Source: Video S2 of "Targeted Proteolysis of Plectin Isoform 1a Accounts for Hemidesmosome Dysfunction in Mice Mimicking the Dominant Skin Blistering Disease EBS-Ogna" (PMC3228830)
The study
The authors study plectin, a protein that links keratin filaments to hemidesmosomes, the complexes that anchor basal skin cells to the tissue below. They use mice and cultured keratinocytes carrying the Ogna mutation, a single amino acid change in plectin's rod domain that causes a dominant skin blistering disease in humans.

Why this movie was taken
It is part of a single-cell migration test. Immortalized (p53-deficient) mouse basal keratinocytes with normal plectin genes were transiently transfected with full-length plectin 1a carrying the Ogna mutation, fused to GFP. A companion movie shows wild-type plectin 1a. Single panel, phase contrast, 10x objective, medium with 0.3 mM calcium. GFP, which marks transfected cells, was recorded only at the first time point and is shown at the start; later frames are phase contrast only. Arrows mark strongly expressing cells used for tracking; numbered arrowheads mark cells left out. Recording began 6 h after plating, one image every 10 min, for a stated 12 h. No clock or scale bar is visible in the two frames checked.

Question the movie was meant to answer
How do keratinocytes expressing the mutant plectin 1a move over the substrate, and at what speed?

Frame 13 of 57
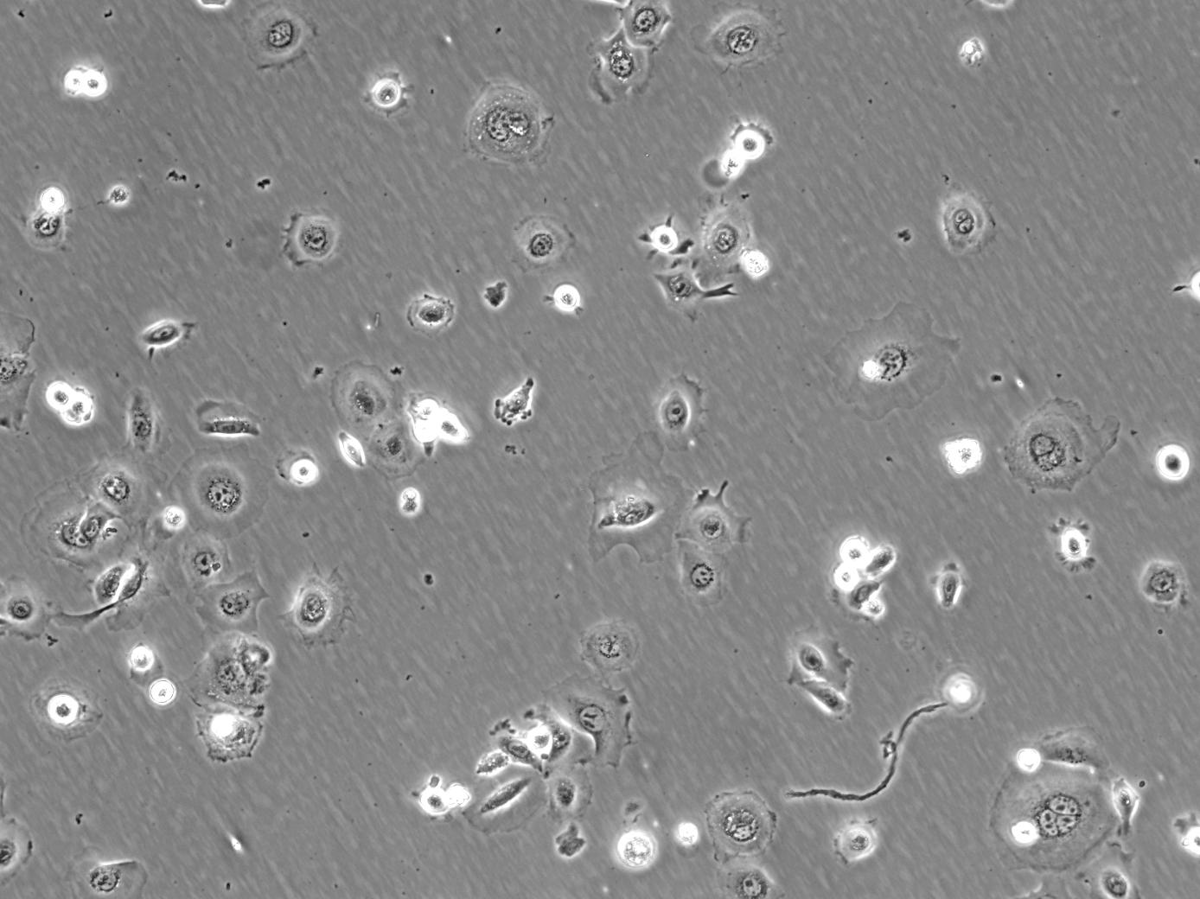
These are basal keratinocytes, each gripping the substrate through integrins while actin-driven lamellae push its edge outward. Plectin 1a bridges keratin filaments to integrin α6β4 in hemidesmosomes, and keratinocytes from plectin-null mice migrate faster (PMC8468861). Plectin's rod is a coiled coil formed by two molecules (PMC8468861), so the Ogna protein can probably pair with the cells' own normal plectin. The experiment asks whether expressing it changes crawling speed.

The opening GFP image shows which cells express the mutant, and it matches the first phase frame closely. Two strong expressers are chosen for tracking: a very large, spread cell in the left-hand group, partly covered by a small neighbour, and a spiky-edged cell just above the central trio. The multinucleated cell and several others are positive but left out. Some phase-bright spheres are positive too, including two of those at far right, so strong expression does not guarantee spreading. Most spread cells show no GFP and serve as neighbours with normal plectin.

The population is sparse and at mixed stages of attachment. Many cells have a thin, roughly circular lamella around a granular centre, so they have adhered without choosing a front. A crescent-shaped cell looks polarized. Spiky margins may be retraction fibres. Round cells may be weakly attached, dividing or dying.

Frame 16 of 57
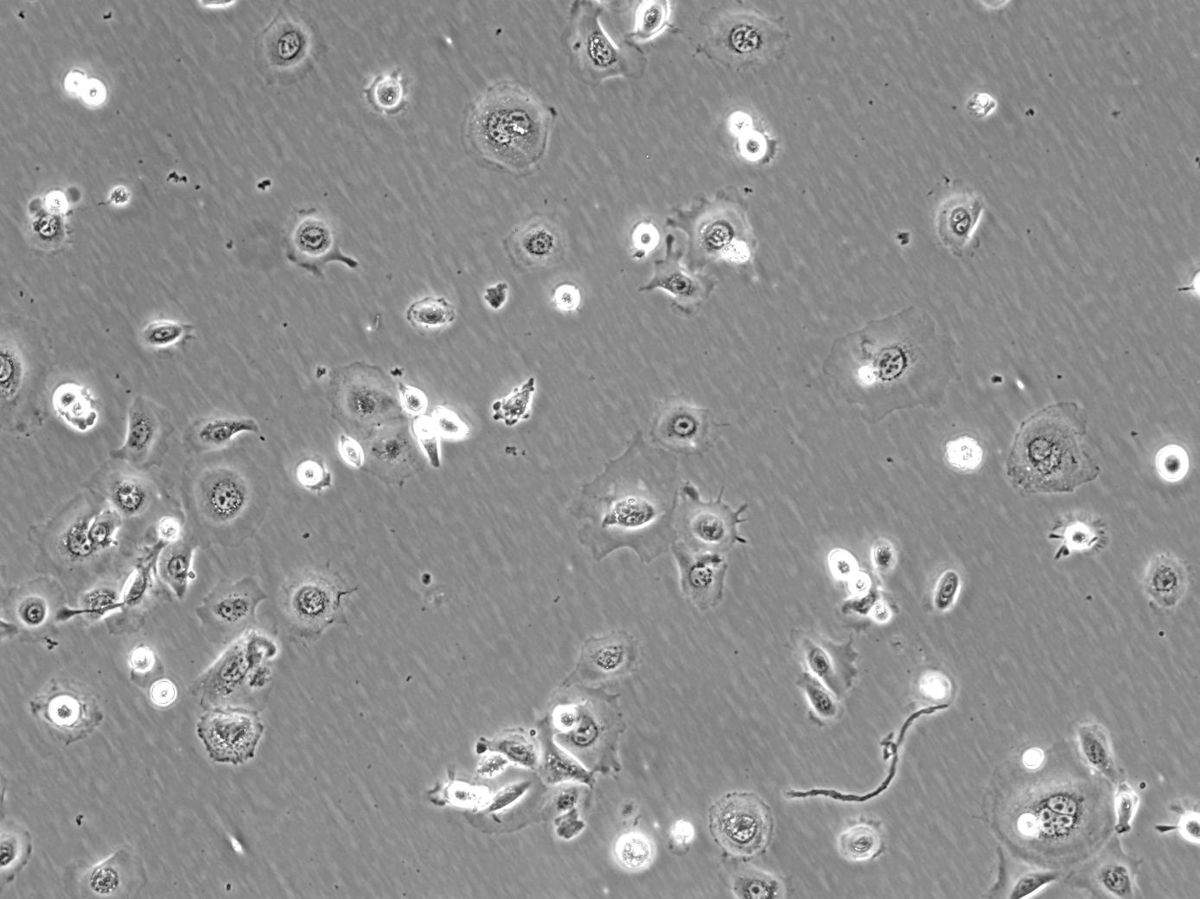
Over these 30 minutes the keratinocytes mostly rework their edges instead of travelling, so protrusion is outpacing net migration. The large spread cell at the right pulls in the lamella it had extended away from its nucleus, leaving dark remnants at that margin, then spreads a smoother edge with its nucleus almost unmoved. That supports reading some spiky margins as retraction.

Polarity is short-lived too. The crescent-shaped cell first lengthens, then gathers its body toward one end and trails a thin tail from the other, probably where rear adhesions release more slowly than actomyosin contracts. One cell in the left-hand group does translocate, by about half its width toward its neighbours, while the round, evenly spread cell beside it stays put. A small bright round cell leaves its site within one 10-minute step, too fast for crawling, so it was probably unattached.

The two marked Ogna plectin expressers behave like these neighbours so far. The one above the central trio swings its lamella, rounds out and shifts its nucleus by about a third of its width. The very large one in the left-hand group hardly moves. Nothing yet separates them from cells with normal plectin only.

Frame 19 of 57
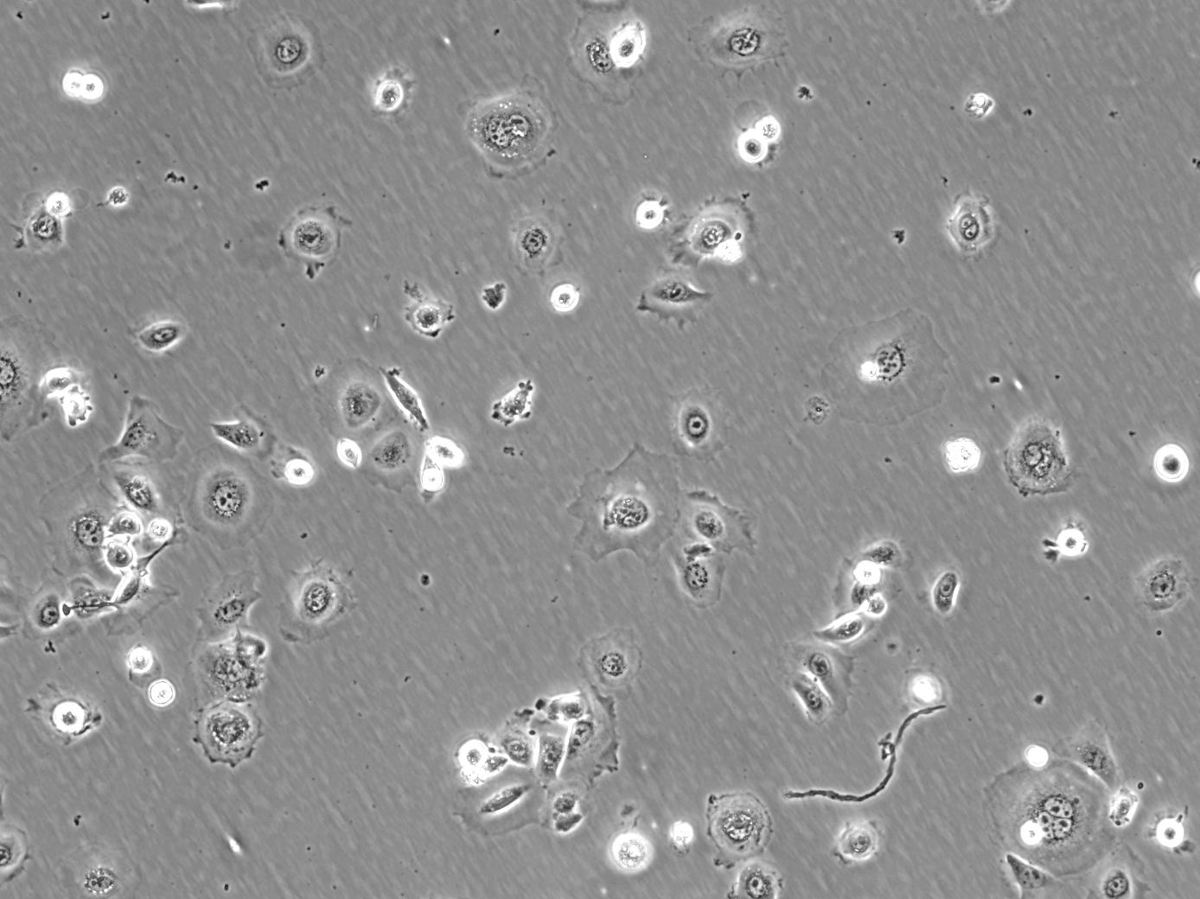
The keratinocytes keep cycling between spreading and contraction, and their direction of travel is still easily reset. The former crescent-shaped cell reverses polarity: its tail end spreads into a lamella, a new tail forms at the opposite end and then shortens, and the body advances only a fraction of its length. The earlier tail therefore did not mark a committed rear. Probably Rac-driven actin assembly and actomyosin contraction swapped ends.

A broadly spread cell to the right pulls most of its lamella in, leaving brief dark remnants, again with little displacement. Cell contacts change too. One small cell draws back from its larger neighbour and spreads sideways, while a phase-bright cell at the upper margin moves against a flat neighbour and rounds up.

In the right-hand cluster, a round bright cell flattens, elongates and crawls outward, so some rounded cells are viable and still attaching. In the left-hand group, two rounded bodies appear side by side. They come from regrouping, not division: the cell that had been travelling toward this group arrives and rounds up beside the small cell already lying against the very large marked expresser.

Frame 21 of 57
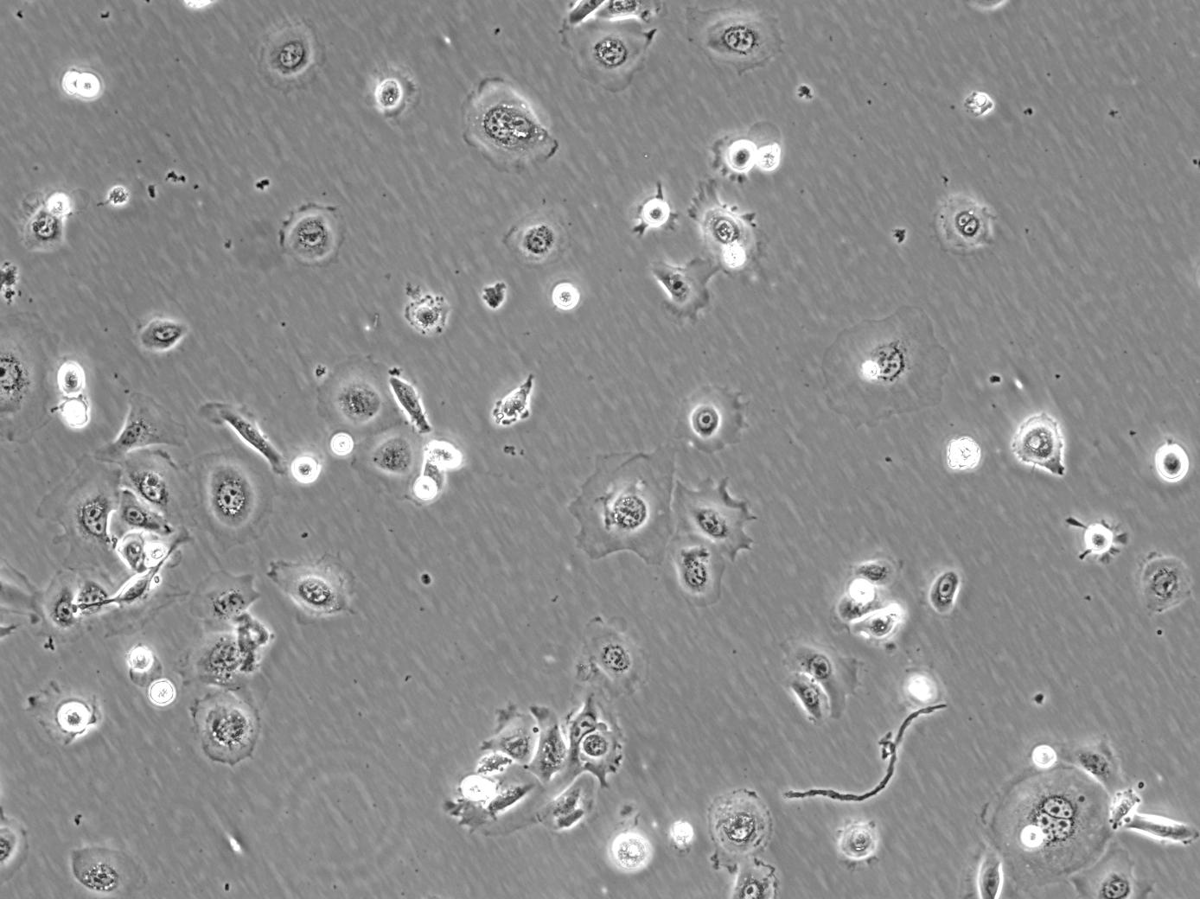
The keratinocytes keep changing shape faster than they travel, and contraction now gives some spread cells a front-rear axis. The broad granular cell at the right draws in its lamella over 20 minutes and becomes a compact teardrop with one dark, pointed tail. Actomyosin is probably pulling against a few adhesions that release slowly. The large round cell near the top also lengthens, its nucleus barely displaced.

Other cells spread. Beside the multinucleated cell, a round, spiky cell becomes a long spindle within one 10-minute step, so its rounding was reversible. The bright cell at the upper margin likewise flattens and slides along its neighbour, while a small spindle below the central upper pair shortens, then fans out a lamella in a new direction.

Where cells touch, margins become scalloped between fixed points, consistent with tension between adhesions. In the left-hand group, both rounded bodies stretch out within 10 minutes; one then stays flat between its neighbours while the other rounds up again against the bright cell. Rounding on contact is therefore brief and reversible here.

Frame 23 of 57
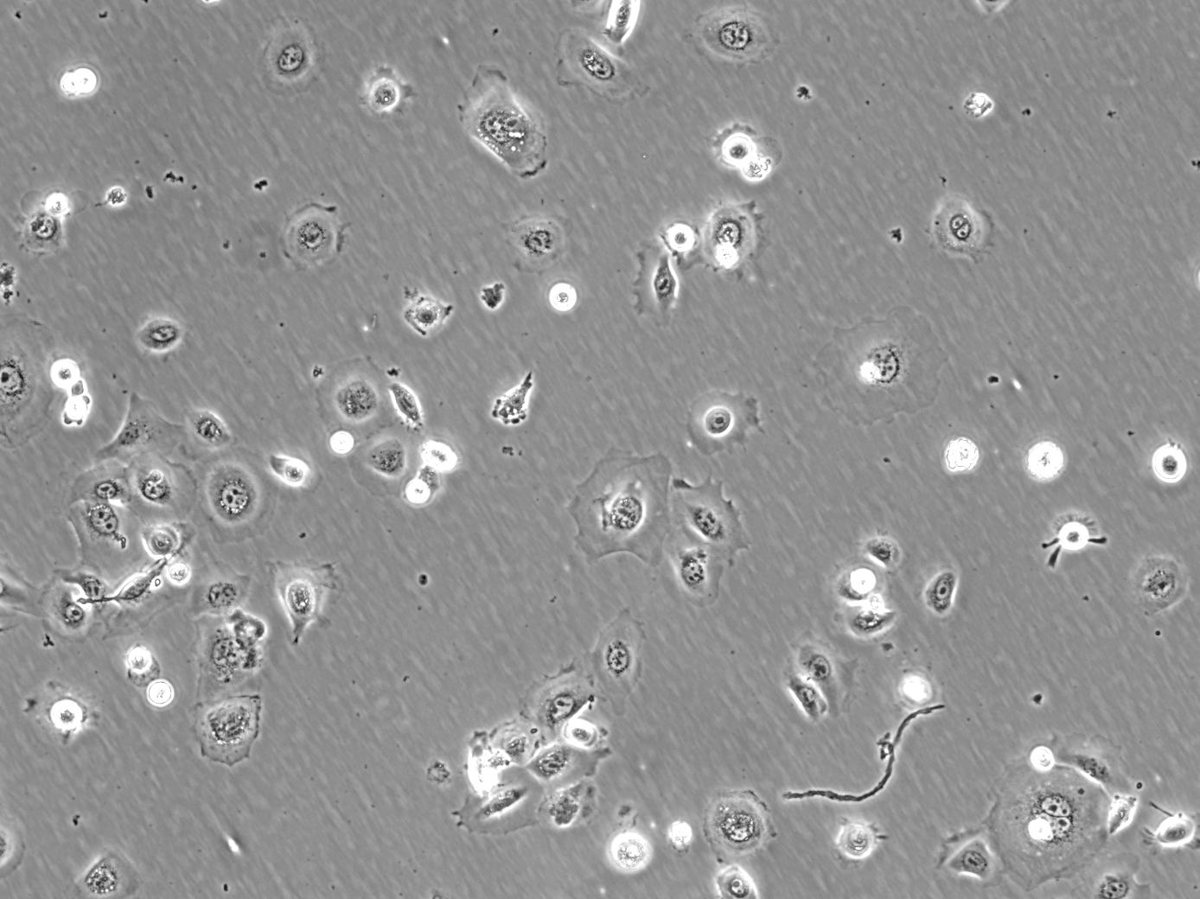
The keratinocytes still contract and respread within 10 to 20 minutes, and contraction does not reliably lead to travel. The teardrop cell at the right loses its tail and becomes a smooth, phase-bright sphere almost in place. Its front-rear axis, noted earlier, was therefore probably a step toward rounding; mitotic entry, loss of adhesion and early death remain possible.

Elsewhere, shortening does move the cell. The long spindle in the left-hand group releases one end and gathers at the other, so its nucleus shifts, while the round cell beyond its released end begins to spread. The star-shaped cell near the upper central pair stretches, then rounds up against its neighbour, probably pulling itself along a surviving attachment. By contrast, the large granular cell nearby swings its lamella around a nearly stationary nucleus.

Beside the multinucleated cell, one spindle fans out as another contracts, leaving thin fibres. Such shape changes make nuclear tracks more reliable than edges for measuring speed.

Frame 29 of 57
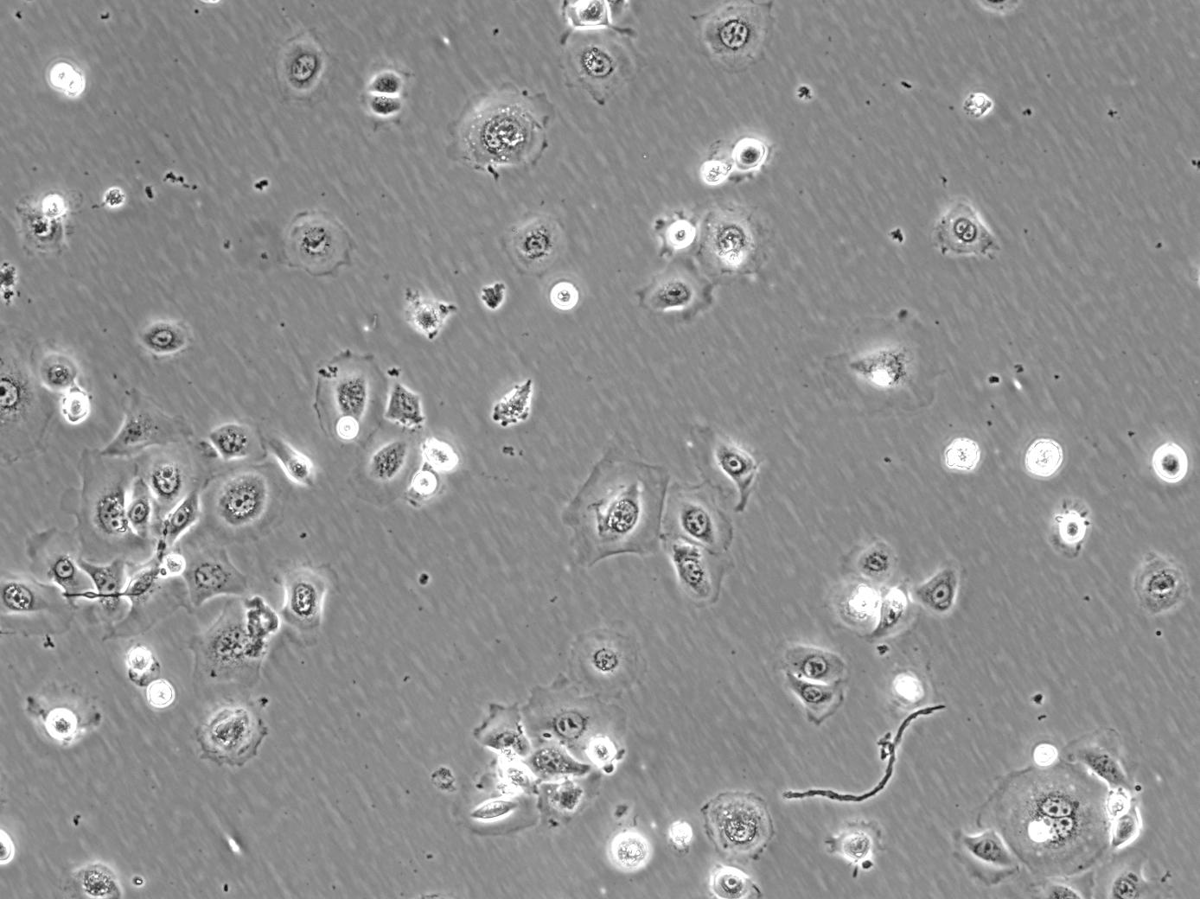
One keratinocyte divides during this hour, the first division this series shows clearly. The isolated spiky cell near the top withdraws its edge, stays a bright sphere for roughly 20 to 30 minutes, then elongates and splits into two similar-sized daughters, still pressed together. It has probably dismantled most of its substrate adhesions for mitosis, and the daughters are only starting to reattach. By contrast, the sphere formed from the teardrop cell has stayed round for about an hour without dividing, which makes ordinary mitosis less likely there, though arrest, detachment or death remain possible.

Crawling cells still reorient often. The cell at the free edge of the left-hand group swings its long axis repeatedly, touches its neighbour and pulls back, with little net travel. The marked Ogna plectin expresser above the central trio does better: it contracts, polarizes, turns and carries its nucleus nearly one body width to meet them, so the mutant protein does not prevent crawling. In the left-hand group, a bright round cell flattens beside the very large marked cell, so attachment is still under way.

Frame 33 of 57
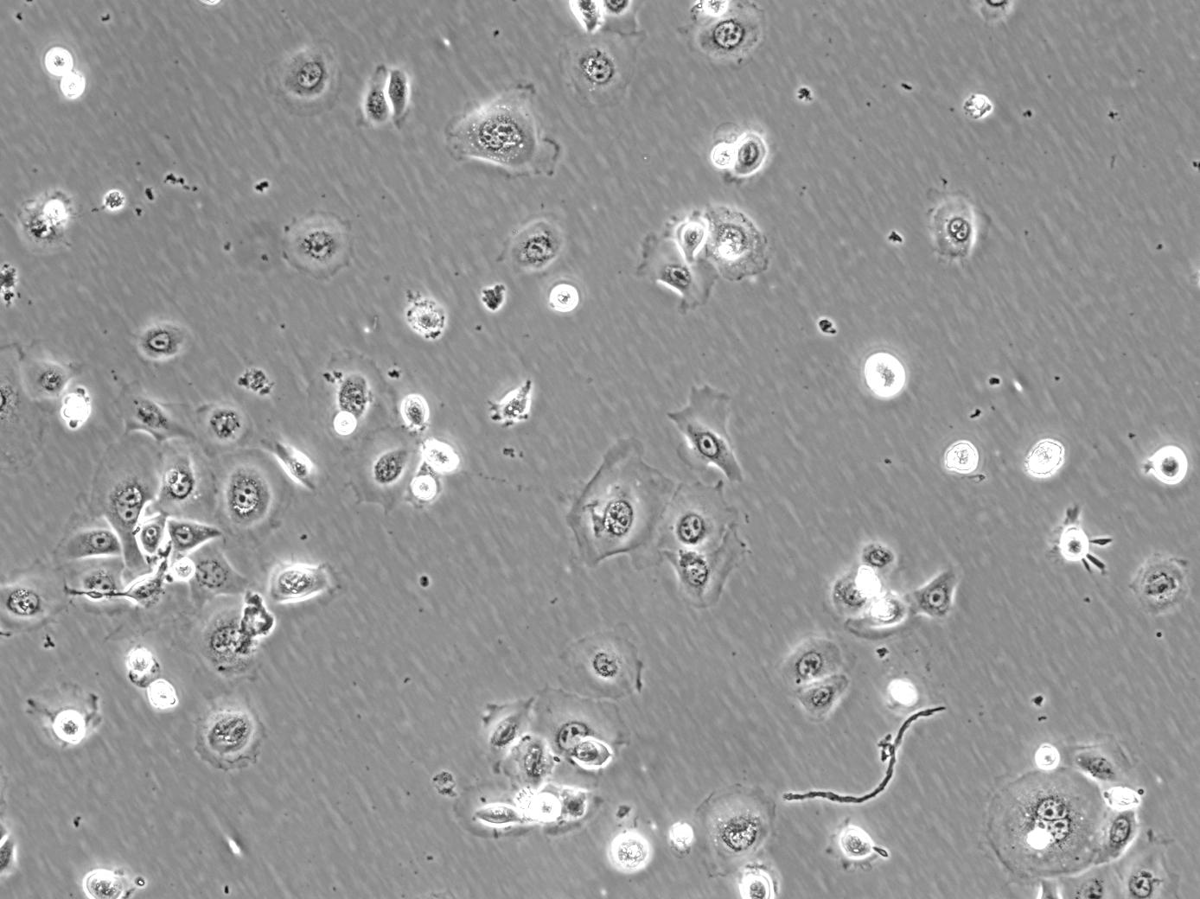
The two new daughters re-establish adhesion within 40 minutes, flattening from rounded halves into spindles, and they begin to turn about each other. The line joining them swings by about 70 degrees, so daughters that lay one above the other now lie side by side. Recovery is therefore quick once division ends, probably as integrin contacts re-form and actin flattens each cell.

The marked Ogna plectin expresser that had joined the central trio leaves again. It lies against its neighbours for 10 to 20 minutes, then swings its long axis, pulls free and extends a lamella away from them. This resembles contact inhibition of locomotion, in which touching suppresses protrusion at the contact and favours a new front elsewhere. The joining noted earlier was thus temporary.

The broad, bright-centred cell at the right loses its lamella within one 10-minute step and then stays a sphere. It could be entering mitosis or detaching; the older spheres nearby remain undivided, so rounding alone cannot decide. In the lower cluster, a cell rounds up, shifts inward and flattens over or against its neighbour.

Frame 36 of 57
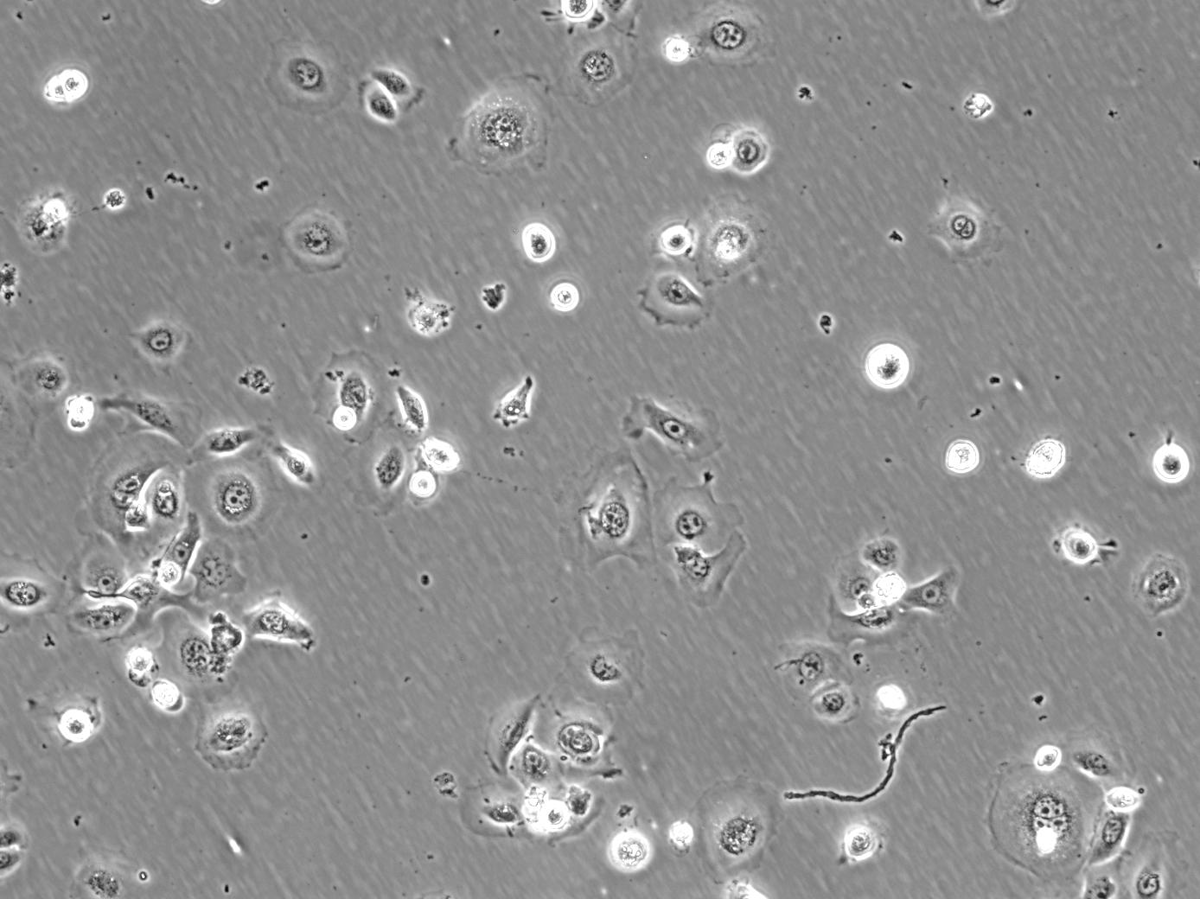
The two daughter keratinocytes stay together and spin faster, turning by roughly 145 degrees about each other in 30 minutes, all in one sense, with little travel as a pair. Each daughter is probably pushing out a lamella along its sister's edge; small groups of other epithelial cells can also rotate together (PMC9943890).

Rounding is clearly reversible in the upper central trio. One cell rounds, leaving retraction fibres, lengthens 10 minutes later, then rounds again, too fast for a typical mitosis. Its lower neighbour fans a lamella away from it. A flat cell nearby contracts into a sphere, and its fate is open.

In the lower cluster, the cell that shifted inward now sits as a round body against its host's nucleus, which bends into a crescent around it. It may lie on top of the host or be sinking into it.

The marked Ogna plectin expresser that left the central trio narrows, swings its axis and spreads again, moving less than a body length. The large granular cell spreads around an almost fixed nucleus. At the left-hand group's free edge, one cell shortens, stretches and shortens again without much net gain.

